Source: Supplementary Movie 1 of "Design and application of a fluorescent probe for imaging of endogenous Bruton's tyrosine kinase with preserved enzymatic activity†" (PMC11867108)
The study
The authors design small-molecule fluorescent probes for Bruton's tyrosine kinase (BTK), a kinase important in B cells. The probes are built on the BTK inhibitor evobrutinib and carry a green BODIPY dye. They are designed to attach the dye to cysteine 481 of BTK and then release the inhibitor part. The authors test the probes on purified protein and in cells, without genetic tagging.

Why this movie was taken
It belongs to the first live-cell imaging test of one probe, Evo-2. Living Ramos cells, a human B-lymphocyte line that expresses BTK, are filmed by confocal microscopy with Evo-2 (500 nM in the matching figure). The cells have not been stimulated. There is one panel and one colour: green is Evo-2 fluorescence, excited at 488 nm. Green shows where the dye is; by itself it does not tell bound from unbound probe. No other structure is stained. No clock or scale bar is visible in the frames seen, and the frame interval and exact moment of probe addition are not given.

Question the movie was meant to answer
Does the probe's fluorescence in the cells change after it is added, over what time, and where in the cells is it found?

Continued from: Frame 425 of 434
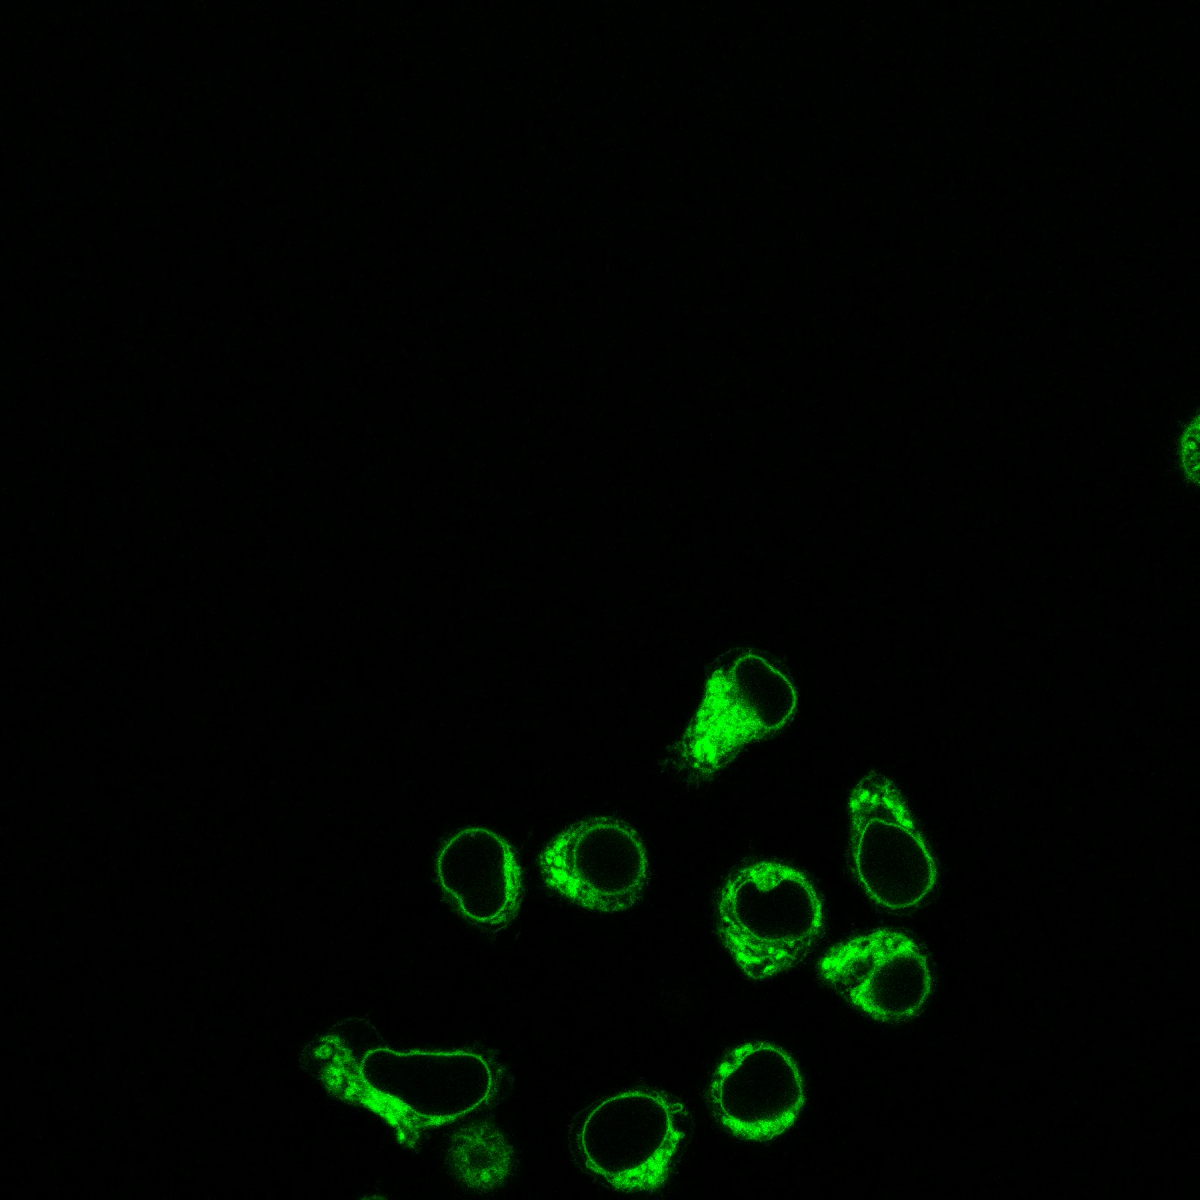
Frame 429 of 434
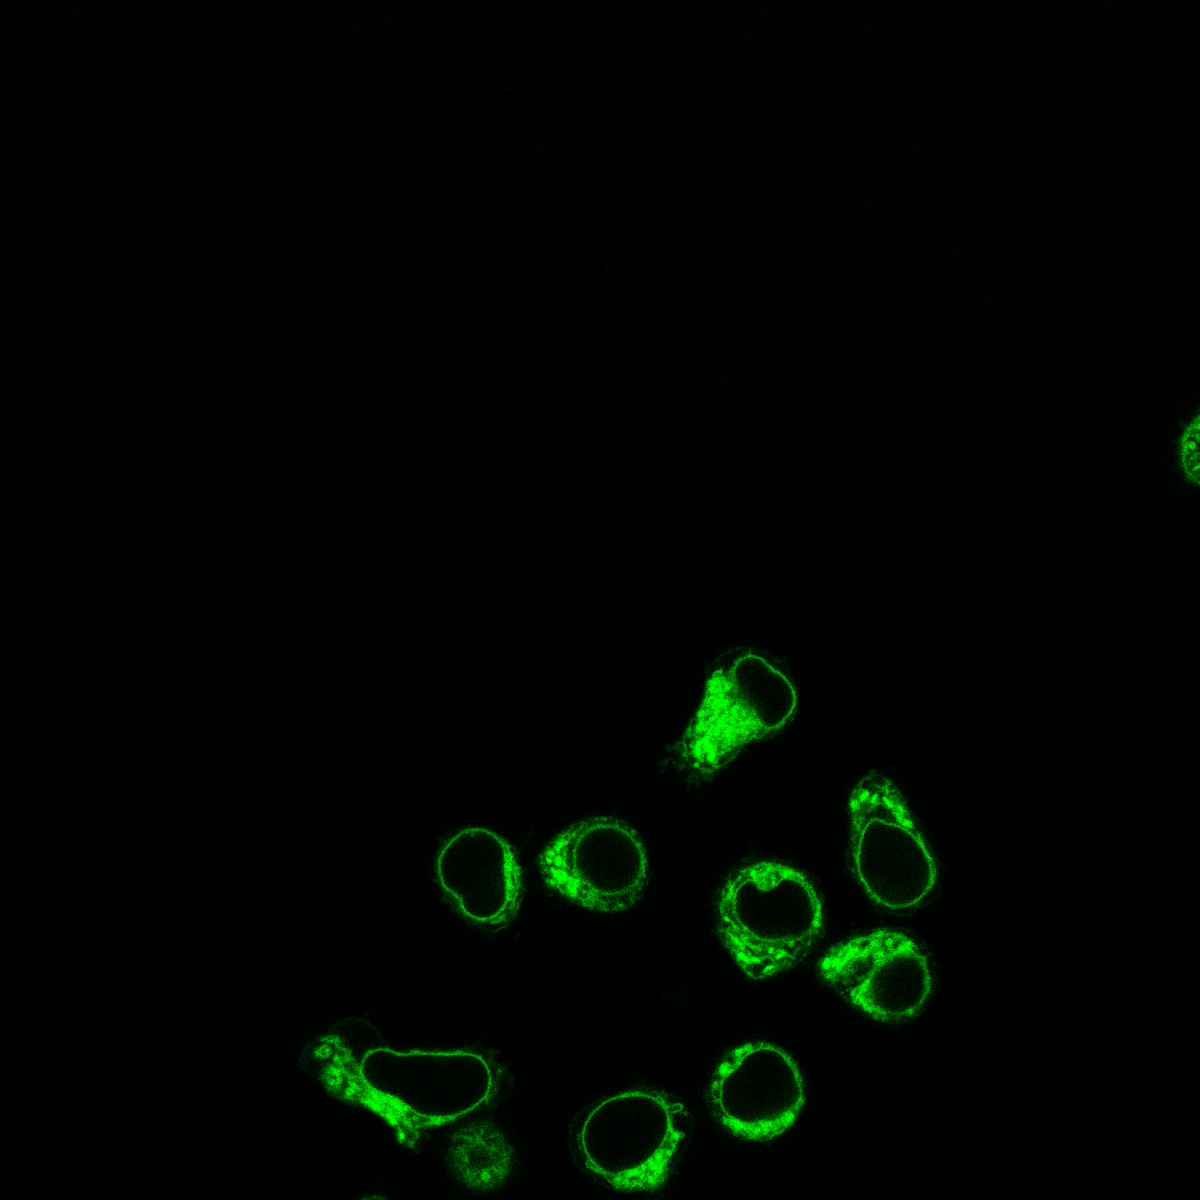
The Ramos cells show no change over these four frames, which again repeat one acquired image: new images arrive every five movie frames and this interval is a single moment. It therefore adds no independent evidence that loading has reached a plateau.

The tapered cell does show how unevenly its cytoplasm holds dye. Short bright bodies cluster between the nucleus and the tip, while the tip itself carries only a dim mesh around dark gaps. The bodies are probably mitochondria, lysosomes or Golgi elements, and the mesh may be ER, so the dye seems to favour some membranes over others. Soluble labelled BTK should spread more evenly through the tip, although a thinner tip would also look dim, and a weak BTK-bound pool could still lie beneath.

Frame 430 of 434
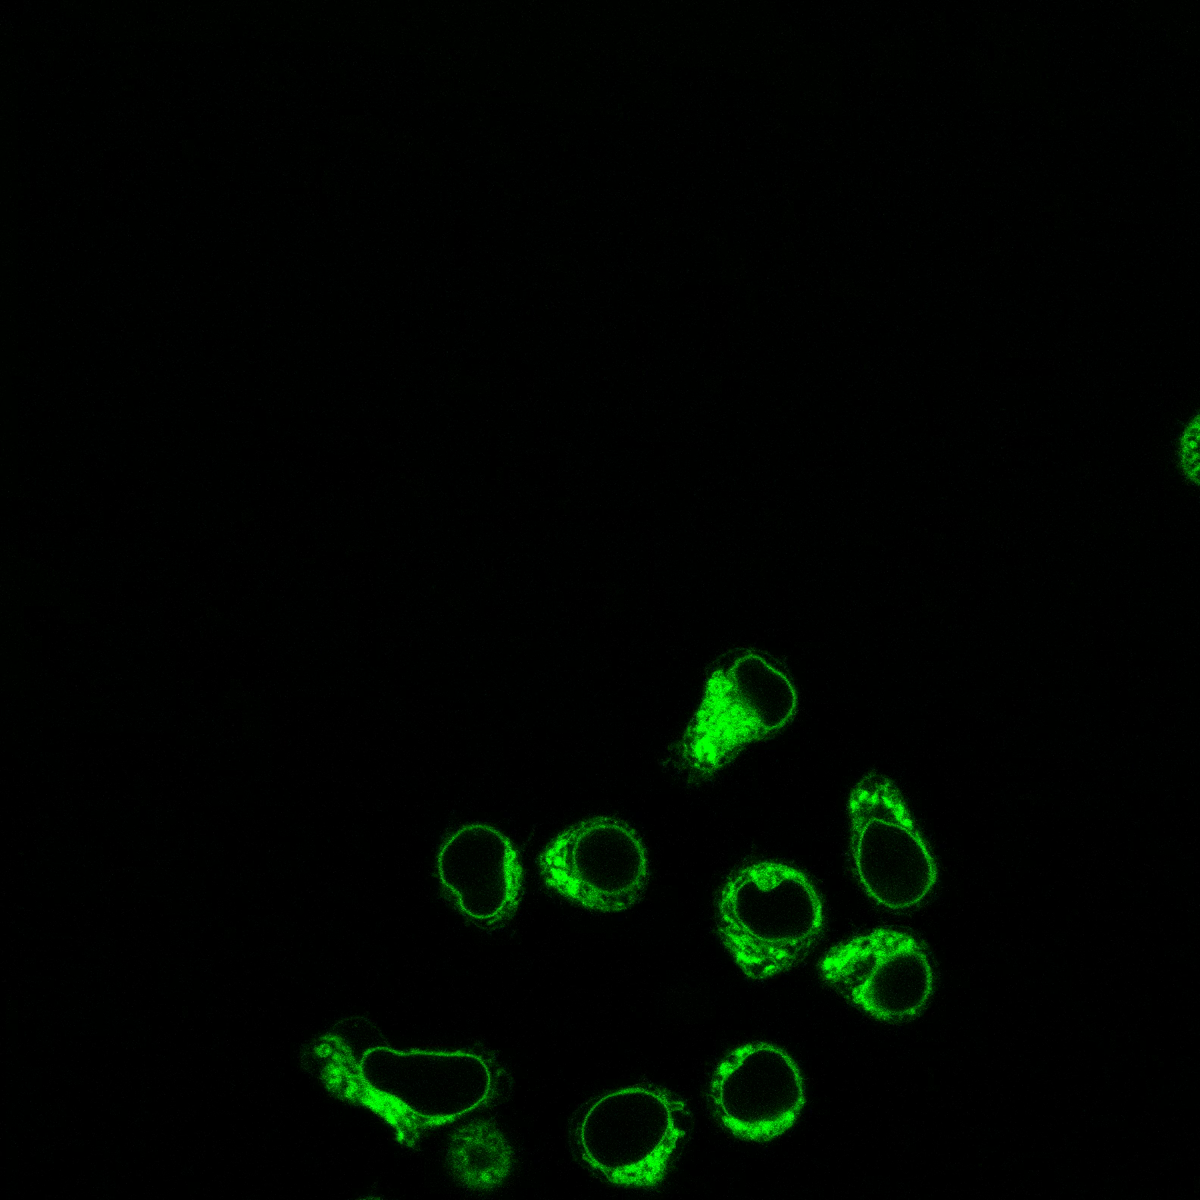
The Ramos cells hold their Evo-2 dye near a steady level, with dark nuclei and no overall gain, while labelled membranes make another small rearrangement. In the lower cell with the large round nucleus, the small loop beside the nuclear rim lengthens into a narrow hairpin: two nearly parallel strands still joined at the far end and meeting the rim at the other. That favours a folded ER or nuclear-envelope tubule, or a bent thin mitochondrion, over a round vesicle. In this cell a dim gap separates the hairpin from the faint outer membrane, so the dye again follows internal membranes more than the surface or the surrounding cytosol. A weaker BTK-bound pool is still not excluded.

The cell with the indented nucleus shifts slightly, carrying its nucleus along while the notch remains, so slow movement continues.

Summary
Evo-2 is designed to enter B cells, dock in BTK's ATP pocket, leave its dye on cysteine 481 and release the inhibitor part. The Ramos cells start dark, and by frame 25 show a faint cytoplasmic rim of newly arrived dye. Dye then accumulates in every cell, speeding up until about frame 90 and gradually slowing after about frame 150, while the medium stays nearly dark, so the cells retain it. Typical signal reaches half its final level near frame 160, nine tenths by frame 325 and about 96 per cent by frame 375. Loss or bleaching could contribute to that plateau; display saturation could only slightly, since few parts of the cells reach the display limit.

Throughout, nuclei stay dark within sharp rims, and rods, round bodies and mesh in the organelle-rich cytoplasm appear early and persist. The cells continue to crawl, reshape and deform their nuclei, so they show no obvious acute toxicity. Each acquired image is shown for about five frames (87 images in all), and without an interval no real rates can be given.

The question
The movie answers this partly. Fluorescence clearly increases inside the cells: it is absent in the first images, barely detectable at frame 25, about 70 per cent of final by frame 230 and near steady from about frame 376. The duration in minutes cannot be given, because neither the interval nor the moment of addition is known, though the dark start suggests addition at about the start.

Location is clear at the compartment level. Dye is cytoplasmic, concentrated at the nuclear rim and in organelle-like bodies, weak at the cell surface and nearly absent from nuclei (frames 230, 395 and 430). The movie does not show that BTK holds the dye. Much of the pattern suits internal membranes better than a soluble kinase, though a weaker BTK-bound pool could lie beneath. In other work a BODIPY-ibrutinib probe was retained in cells independently of BTK level (PMC13191727), while another matched tagged BTK closely after a 24-hour wash (PMC3998017); this movie shows no wash.

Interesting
1. An organelle-free bulge on the elongated cell, first faintly visible near frame 325 and clear from 395 to 430, stays about as dim as the nucleus, roughly one twenty-fifth of the organelle-filled cytoplasm at frame 395. Dye may be mainly in ER and other membranes, with little in cytosol. I am moderately confident, since a thin bulge would also look dim. Organelle markers, evobrutinib competition, washout and BTK-knockout cells would test this.

2. The dye picks out rods and round bodies from about frames 75–105, and these keep their kind and scale while they brighten. The same membranes may simply fill with dye; colchicine-BODIPY conjugates reach ER- and mitochondria-like membranes within minutes (PMC12261228). The persistence is clear, the identity is not. Mitochondrial, lysosomal and ER markers and a dye-only control would help.

3. Nuclei buckle, notch and partly recover: the indented nucleus folds most deeply at about frames 300–340 and has largely opened by 390. Cytoskeletal or organelle pressure on a pliable envelope could do this. The deformation is clear, but the cause and any link to the probe are unknown, and a shifting optical section could add to it. Untreated cells with a nuclear dye, and myosin or microtubule inhibitors, would test it.

